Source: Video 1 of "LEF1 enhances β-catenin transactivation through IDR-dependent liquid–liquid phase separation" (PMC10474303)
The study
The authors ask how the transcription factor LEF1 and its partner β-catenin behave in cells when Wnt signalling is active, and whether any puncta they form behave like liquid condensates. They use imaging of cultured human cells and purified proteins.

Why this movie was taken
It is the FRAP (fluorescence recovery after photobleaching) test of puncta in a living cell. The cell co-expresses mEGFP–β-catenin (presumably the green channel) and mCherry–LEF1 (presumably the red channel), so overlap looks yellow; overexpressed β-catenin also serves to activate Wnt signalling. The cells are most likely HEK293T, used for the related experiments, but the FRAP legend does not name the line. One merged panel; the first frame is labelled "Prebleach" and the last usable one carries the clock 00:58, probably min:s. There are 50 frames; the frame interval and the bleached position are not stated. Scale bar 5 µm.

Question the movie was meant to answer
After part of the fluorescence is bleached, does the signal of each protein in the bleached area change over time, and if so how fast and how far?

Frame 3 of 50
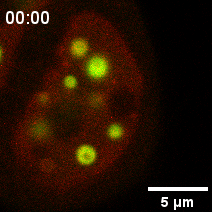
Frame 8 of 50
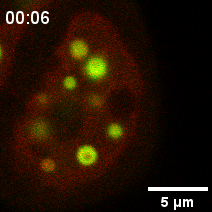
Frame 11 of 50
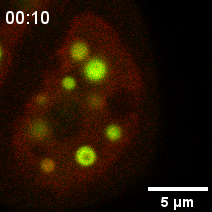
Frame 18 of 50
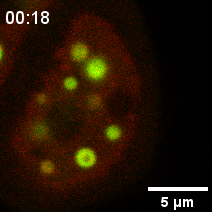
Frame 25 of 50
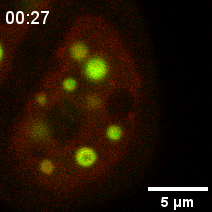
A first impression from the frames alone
LEF1 refills the body much further than β-catenin, leaving a lasting change in the visible protein ratio. Seen: both proteins return from the first seconds, but mCherry–LEF1 levels near four-fifths of its loss (after allowing for fading) and mEGFP–β-catenin at somewhat under half, so the body stays LEF1-weighted to the end, while similar unbleached bodies stay β-catenin-rich. Established: β-catenin binds LEF1's N-terminus, so one co-moving complex would be expected to recover in parallel. Inference: LEF1 exchanges largely without β-catenin, while part of β-catenin is held by another partner, by itself, or by a slow network. β-catenin as the slower component, and the DNA-binding factor as the more mobile one, reverses a simple picture of LEF1 as the anchor. Scarce free β-catenin or different bleach damage could also contribute.

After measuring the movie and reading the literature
LEF1 refills one bleached droplet more than β-catenin
In the only nuclear body that was bleached (1 of 1), LEF1 came back within seconds to about four-fifths of its loss after correction for fading, whereas β-catenin regained just under half within a minute, so the two labels did not return in step; why is untested.

The tests that would settle the mechanism cannot be run here: one body is bleached in one cell (1 of 1), with no tag swap, fixed-cell bleach or recording beyond 58 s. The other movie has no bleaching. A referee wrote that an earlier FRAP movie recovered only in green; it was replaced and is not available, so repeatability is open.

What is seen is sound for this body. LEF1 returns within seconds. β-catenin climbs in two phases, about 2.5 and 15 s, and nearly levels below half its loss. Corrected with four bright unbleached bodies, LEF1 regains 0.84 of its loss and β-catenin 0.465; red exceeds green with every reference, though the values move, from 0.64 to 1.04 for red across methods and from 0.31 to 0.60 for green when dim, drifting bodies are used. The body's red/green ratio rises from 0.76 to 1.10 while the four bright bodies fall; dimmer bodies are red-rich anyway.

The strongest result against it is that uncorrected end points are equal, 0.46 and 0.44, as in the authors' raw plot of this same body (Fig S1D), whose text says only that both exchange. But mCherry fades by about a quarter, and before most of that, at 10–17 s, uncorrected LEF1 is at 0.67±0.03 and β-catenin at 0.37±0.005. Green leaking into red cannot produce this; removing it widens the gap.

The cause is inferred. β-catenin is about ten-fold enriched in the body and LEF1 about 2.4-fold, and in P bodies concentrated proteins likewise exchange more slowly than weakly enriched ones. Depletion of fluorescent β-catenin is minor: allowing for it gives about 0.51. Dark-state reversal and light damage remain: starting the count later keeps the order, with a smaller gap in some cases. Since most LEF1 lies outside bodies, the curves do not show bound pairs separating.

I do not claim that β-catenin is the scaffold. Its bodies appear before mCherry–LEF1 is detectable, yet its foci fall from about 66% to 16% of cells with LEF1 lacking the β-catenin-binding region, and it looks largely diffuse with most LEF1 disordered-region mutants.

Verdict: a real two-colour difference in one body, plotted raw but undiscussed in the source; a new case of a familiar pattern, worth a tag-swapped repeat on many bodies.

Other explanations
1. Fluorophore photophysics (about 22% as main cause): dark-state reversal inflating red, or light damage fixing the green-tagged material. For: bleach left 0.50 of red but 0.11 of green; photoswitching gives false fast FRAP components within seconds (PMC4169462; data there for GFP, so mCherry is not tested). Against: starting at frames 4–7 keeps the order, red 0.77, 0.58, 0.71, 0.50 and green 0.39, 0.33, 0.30, 0.25. The gap is smaller in some of these; damage is not excluded.

2. Fading-correction artefact (about 5%). For: uncorrected end points equal. Against: uncorrected 10–17 s gap 0.67 vs 0.37.

3. Depleted β-catenin pool (about 8% as main cause; real but minor). Nucleoplasmic green drops to 0.85 at the bleach, red to 0.945; allowing for it gives green about 0.51. Slow supply may still delay it.

4. Slow rather than immobile β-catenin: compatible with the best explanation. Biphasic green, small positive late slope, paper's raw curve still creeping up.

5. Nucleoplasm above/below the body: not sole cause, ring-subtracted gap remains.

6. Green bleed-through into red: subtracting 10% of green moves red to 1.00, so removal widens the gap; 20–30% gives impossible values, 1.46 and 3.81.

7. Axial drift (about 5%): dim body L1 gains about 1.3-fold in green and L2 loses; bright references agree within about 9%. The bleached body's own drift cannot be checked, but would affect both colours.

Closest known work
Nearest: PMC7373430 (yeast P bodies, opened). Whole-body FRAP of 19 proteins: highly concentrated ones exchange slowly, weakly concentrated ones faster, with fractional recovery also compared; not explained by a smaller cytoplasmic pool. Same rule. New here: only that one LEF1/β-catenin body shows the same ordering in two colours at once.

PMC10474303 (source, opened): same body, raw curve; no correction or comparison.

PMC11460698 (opened): β-catenin and LEF1 co-condense in vitro and in cells; no FRAP/photobleaching text match.

PMC4169462 (opened): photoswitching artefacts in FRAP.

PMC9758202 (opened): classical FRAP reports interaction dynamics, not phase separation.

PMC13645380 (opened): exchange limits, scaffold–client framework.

PMC6898777 (Zamudio 2019): not in the open collection, unread; β-catenin FRAP there cannot be excluded. Nuclear β-catenin/LEF1 FRAP papers searched for, none found.

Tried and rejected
Rejected as sole cause: duplicate frames; reference choice, including dim bodies and nucleoplasm; no correction, which equalises end points but leaves the early gap; ring subtraction; bleed-through subtraction; reservoir budget; sham comparison of bright bodies. Inconclusive: later starting frames keep the order but shrink the gap in some; radial refill is nearly uniform, but the body (about 0.5 µm radius) is too small to separate interior mixing from boundary entry. Dropped after viewing Fig 3: a claim that β-catenin is the scaffold.

